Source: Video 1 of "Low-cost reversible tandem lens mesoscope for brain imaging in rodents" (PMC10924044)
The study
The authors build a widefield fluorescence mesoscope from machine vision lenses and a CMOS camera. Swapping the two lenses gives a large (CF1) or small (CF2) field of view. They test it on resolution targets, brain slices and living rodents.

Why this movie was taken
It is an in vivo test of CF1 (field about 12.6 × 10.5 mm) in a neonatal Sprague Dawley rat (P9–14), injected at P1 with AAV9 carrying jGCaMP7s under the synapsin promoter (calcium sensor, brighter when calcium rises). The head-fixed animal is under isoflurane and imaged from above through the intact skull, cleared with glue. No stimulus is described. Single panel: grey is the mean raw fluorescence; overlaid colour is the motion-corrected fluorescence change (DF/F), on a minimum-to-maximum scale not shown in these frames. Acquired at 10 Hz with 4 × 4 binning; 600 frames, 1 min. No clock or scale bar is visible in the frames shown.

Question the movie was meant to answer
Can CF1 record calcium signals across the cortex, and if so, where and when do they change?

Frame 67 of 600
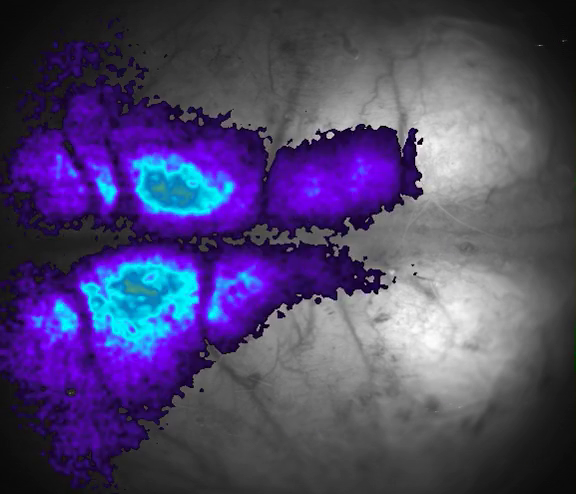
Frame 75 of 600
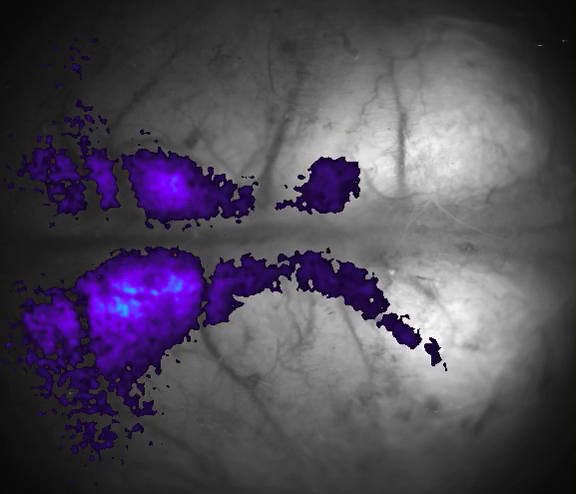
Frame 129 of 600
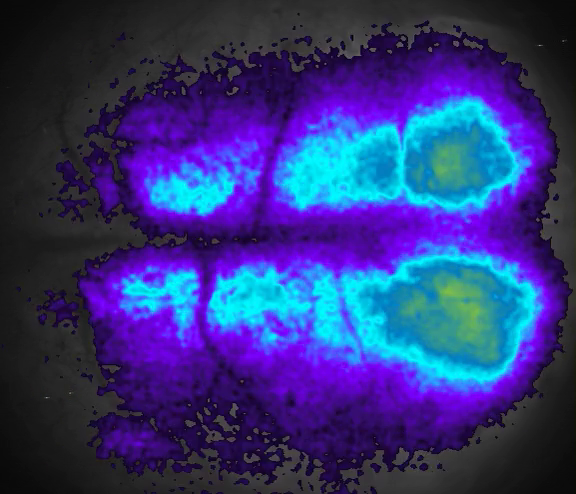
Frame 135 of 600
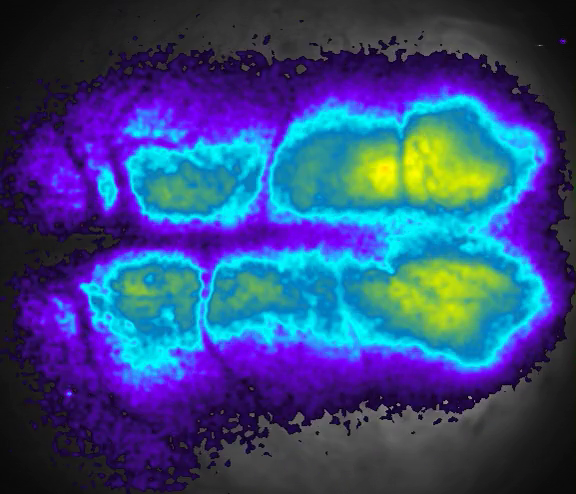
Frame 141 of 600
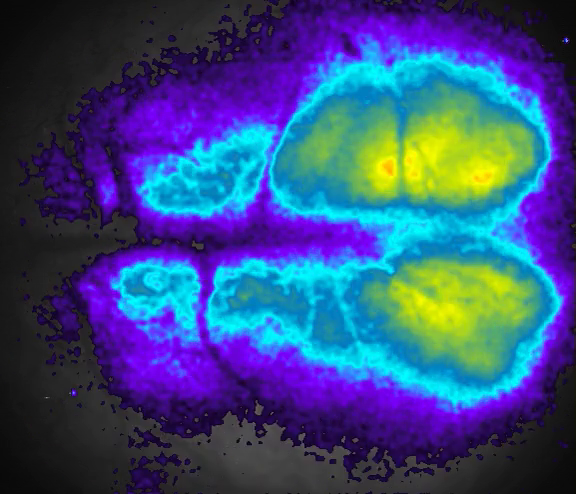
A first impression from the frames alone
Event starting points may follow a repeating order: small outer-patch event, then medial event, then patch-led burst. The notes give a patch event at 1.1-1.4 s, a medial event at 6.1 s and a patch-led burst at 12.0 s. The order recurs as outer patches 18.8 s, medial chain 23.0 s, patch burst 30.2 s, and again as outer patches 46.3 s, medial event 49.9 s, patch-led event 59.3 s. Patch-to-medial delays are 5.0, 4.2 and 3.6 s; medial-to-burst delays are 5.9, 7.2 and 9.4 s. The notes treated the changing order as variable starts. A motif could mean each event biases where the next begins, through local depression and recovery or a slow subcortical cycle. Caveats: only three cycles, found after the fact; the first patch event was one-sided; the 37.2 s event and several small ones do not fit; times after 27.4 s come from the notes, apart from frame 599.

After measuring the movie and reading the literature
Repeating order of burst starts not established
In one minute of calcium imaging of one anaesthetised baby rat's cortex, activity starts in different places at different times, and an apparent three-step repeating order appears only if a strong wave is not counted as an event of its own.

The decisive test, scoring starts blind in many minutes from several pups, cannot be run: there is one rat and one minute. The tests that can be run disagree according to how events are split, so the repeating order is not established.

The events are real. Nine of nine cited events appear near the quoted times, eight of them on both sides of the brain. The three large patch-led bursts, near 12, 30.3 and 59.4 s, each start in the lower patch, with the upper following within a few frames.

The claimed order is small outer-patch event, then midline event, then large patch-led burst. It leaves out about half of the 18 events I catalogued. The most important omission is a strong two-sided patch wave at 7.5-9 s, 1.4 s after the first midline start, which the authors show in Fig. 6b. If this wave and a smaller one at 24.5 s count as events, the motif occurs twice and any motif repeats that often in 60% of shuffles. If both are treated as continuations of the midline events, it occurs three times, p=0.011-0.028 after allowing for choice of motif. Planted motifs are detected (p=0.003 or less). The movie does not settle the choice: colour never vanishes between the midline event and the wave, but the patches go dark for three frames and light again.

Other tests are mixed. Plain patch-medial-patch triplets are near chance in 28 of 29 settings, though that test is weak. Growing-size triplets pass p<0.05 in 8 of those 29. A size-cut version, with a cut I chose after seeing the data, has p<0.06 in 15 of 18. Circular shifting of midline onsets gives p=0.18, and neighbouring starts are neither closer nor farther than shuffled. The 23.1 s event changes from midline-led to patch-led at a brighter threshold, which meets the first reader's own refutation rule in part.

The mouse movies show no serial dependence of starts, 0 of 2, but cannot test this motif.

The simplest reading for this animal is shifting starts with the patches most common, as imaged in adult rats under isoflurane, where onset sites appeared non-ordered (PMC7835516). That these are burst-suppression bursts is inferred; there is no EEG. Local depression and a subcortical cycle are untested. A weak bias cannot be excluded (about 0.1). The paper plots the activity but does not analyse its order.

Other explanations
(a) A real bias of the next start by local depression and recovery: about 0.07. For: corrected p=0.011-0.028 with waves merged; a depletion-recovery model gives spatially heterogeneous bursts (PMC4341547). Against: patch zones become active again 1.3-1.4 s after 3 of 5 medial onsets, and a large burst starts in the patch 4.4 s after the patch's own large wave; no serial distance effect. Mechanism untested.
(b) Slow subcortical cycle: about 0.04. For: thalamic TTX shifts onset sites in adult rats. Against: irregular medial-to-patch delays; timing p=0.18. No subcortical recording.
(c) Display threshold makes the order: about 0.06. The colour starts at 5% DF/F over a mean or 200-frame moving F0, so small events near big ones may be hidden; the lead zone at 23.1 s changes with threshold. Against: the large events are clear and bilateral. The exact F0 used for the movie is unknown, so this cannot be run.
(d) Edge glow at frames 565, 573, 581, 589 (spacing 0.8 s): breathing, motion or edge effect is a guess, untested. Removing it leaves the test outcomes mixed as before.

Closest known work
Nearest: PMC7835516 (Ming et al. 2021, opened). Same: widefield calcium imaging of isoflurane bursts in Sprague Dawley rats, focal onsets at shifting sites, mirrored hemispheres. Differs: adults, dye OGB-1, 40-120 Hz with LFP, 153 bursts; site distribution 'appeared non-ordered'; no burst-to-burst order test in the passages read. Left as new: only the untested idea that one origin biases the next, and the neonatal age.
PMC4341547 (opened): model of heterogeneous burst suppression by synaptic depletion and recovery; passages read give no origin-order data.
PMC13333928 (opened): mouse isoflurane bursts; recently recruited neurons more often recalled in next events; about cells, not origin zones.
PMC12160389 (opened): ferret visual cortex; stereotyped patterns within events lasting up to about 1 s, not an order of events seconds apart.

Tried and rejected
My first version used a Fig. 6a trace to argue that the first event was two-sided; box and trace disagree, so that is withdrawn. It also counted late edge glow as patch events; rerun without it. It underplayed results for the motif; the size-cut and corrected tests are now given. In a check the sizes of the 'most favourable' list were entered by hand; two small ones near 41 s are approximate and do not affect cuts of 2000 or 5000. Two scripts ran out of memory and were rerun. Zone borders were set by eye; 3 positions tried. Seven literature searches gave no paper on origin order between events. Which end is anterior is not stated, so areas are not named.

